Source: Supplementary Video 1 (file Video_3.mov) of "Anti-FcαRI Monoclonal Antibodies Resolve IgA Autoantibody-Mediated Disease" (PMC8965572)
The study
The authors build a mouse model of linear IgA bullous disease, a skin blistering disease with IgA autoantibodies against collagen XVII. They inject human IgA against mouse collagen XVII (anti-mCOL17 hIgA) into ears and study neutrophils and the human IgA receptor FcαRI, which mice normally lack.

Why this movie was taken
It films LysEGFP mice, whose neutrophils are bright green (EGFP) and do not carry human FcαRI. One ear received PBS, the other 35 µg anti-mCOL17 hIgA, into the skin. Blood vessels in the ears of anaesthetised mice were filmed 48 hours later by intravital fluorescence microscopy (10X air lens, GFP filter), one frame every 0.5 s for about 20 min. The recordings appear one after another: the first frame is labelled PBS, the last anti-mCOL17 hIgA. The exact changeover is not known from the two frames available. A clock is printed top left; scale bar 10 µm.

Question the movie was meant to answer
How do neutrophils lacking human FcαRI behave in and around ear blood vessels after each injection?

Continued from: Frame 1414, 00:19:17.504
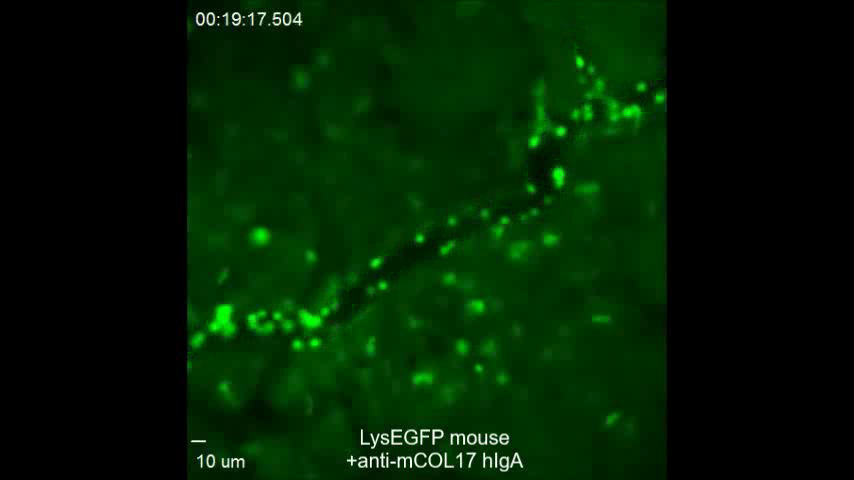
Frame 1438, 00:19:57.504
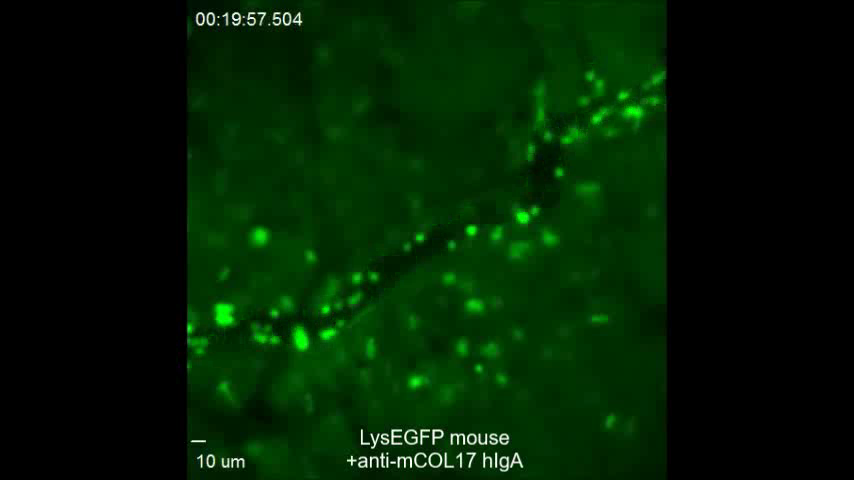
Neutrophils still roll through this venule, but the gentler bend slows them rather than stopping them. A bright pair just past the sharp bend advances about 27 µm in the last 5 s, roughly 5 µm/s. On the lower wall of the gentler bend, spaced cells at 19 min 32 s condense into a dense clump by 19 min 52 s, which creeps at only about 1 µm/s and then appears to break up. Denser selectin bonds, weaker local flow or cell-to-cell tethering could all do this, so I would now call it slow rolling rather than trapping.

At the near end, arrivals build a chain on the bright core at 19 min 22 s, then peel away. The compact core left on the upper margin, now seen for 4 min 20 s, is firmly arrested or perhaps already outside the wall.

The venule now carries about 38 bright signals along its wall, twice the 19 of the first two minutes, while the dermis holds about as many as it did then. Arrival has therefore grown during filming without a visible gain in the tissue. Dermal cells move about 6 µm or less, and I see no wall crossing. Neutrophils without FcαRI can therefore be plentiful in an antibody-injected ear, but this single field cannot show that antibody drew them in.

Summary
Neutrophils in both ears roll on a dermal vessel, most likely a venule, and some stop on it. Selectins and integrins are the probable tethers, though none was labelled. In the PBS ear, about fifteen bright cells lined the wall at 0:00, and many were arrested: roughly two dozen holds lasted about a minute to over 4 min, nearly all before 8:05. These cells then let go, later contacts came in waves, and three remained at 18:21. Tissue drift hid the middle of that vessel, but not the near segment. Rolling near 18:21 to 19:25 averaged roughly 2 to 5 µm/s, with faster runs.

In the anti-mCOL17 hIgA ear, dozens of EGFP-positive cells were present from the first second, on the wall and in the dermis. During filming, bright signals on the wall doubled, from about 19 to 38, while dermal numbers changed little. Two upstream branches and a side branch at the near end fed cells that rolled at roughly 3 to 6 µm/s in the straight segment, but about 1 µm/s at the near end, where they bunched from about 5 min. Only a few clearly stopped for a minute or more (inner corner of the sharp bend, 10:26 to 12:16; straight segment, 16:06 to 17:21). Dermal cells moved only about 2 to 3 µm per minute, without evident convergence. I saw no definite wall crossing in either ear.

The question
The movie answers this partly. Neutrophils without human FcαRI roll and stop reversibly after either injection, and arrest was, if anything, commoner early in the PBS ear. Two differences remain: the dermis, empty of bright cells with PBS but holding about 25 detectable signals after antibody, and the wall, which filled over 20 min after antibody but emptied after PBS.

One field per ear cannot show that antibody caused either difference. In the study's companion movie, a PBS ear of mice whose neutrophils carry FcαRI also has some EGFP-positive cells in the dermis, so a PBS dermis is not always empty. The antibody-treated ear there has its vessel packed with cells, far more than here, which fits receptor-driven amplification, again in one field. Without control IgA, this movie cannot say what drew cells in, and some dermal cells may be monocytes or macrophages.

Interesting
1. Cells clump and release at fixed stretches of the antibody-treated venule (15:37, 18:27 to 19:57), and one such stretch lies where a side branch opens. The clumping is clear; the cause is not. Dense selectins, slow local flow where vessels join, or tethering between neutrophils could explain it. Mapping P- and E-selectin, tracking flow with beads and blocking L-selectin or PSGL-1 would separate these.

2. Two different kinds of cell seem to sit beside this venule. The round cell above it and elongated cells at both bends stay for the whole 20 min, so they may be perivascular macrophages, since this reporter is not restricted to neutrophils. Another cell, at the near end, sends out a thin process from about 12:10 and becomes a narrow cell that creeps some 20 µm away by 19:01. It may have left the vessel or crawled up the side branch against the flow. Confidence is low; Ly6G and CD206 labels, a vessel-wall label and depth imaging would decide.

3. Dermal cells crawl slowly without gathering, suggesting weak or absent attractant gradients; confidence is moderate. In a related mouse blistering model, EGFP-positive cells first enter the dermis and reach the antibody layer later (PMC7066238), and blocking an activating IgG receptor prevented disease while more neutrophils, not fewer, entered the skin (PMC9606225). Entry and activation may likewise be separate steps here. Three-dimensional tracking with labelled IgA, and with LTB4 added, would test it.

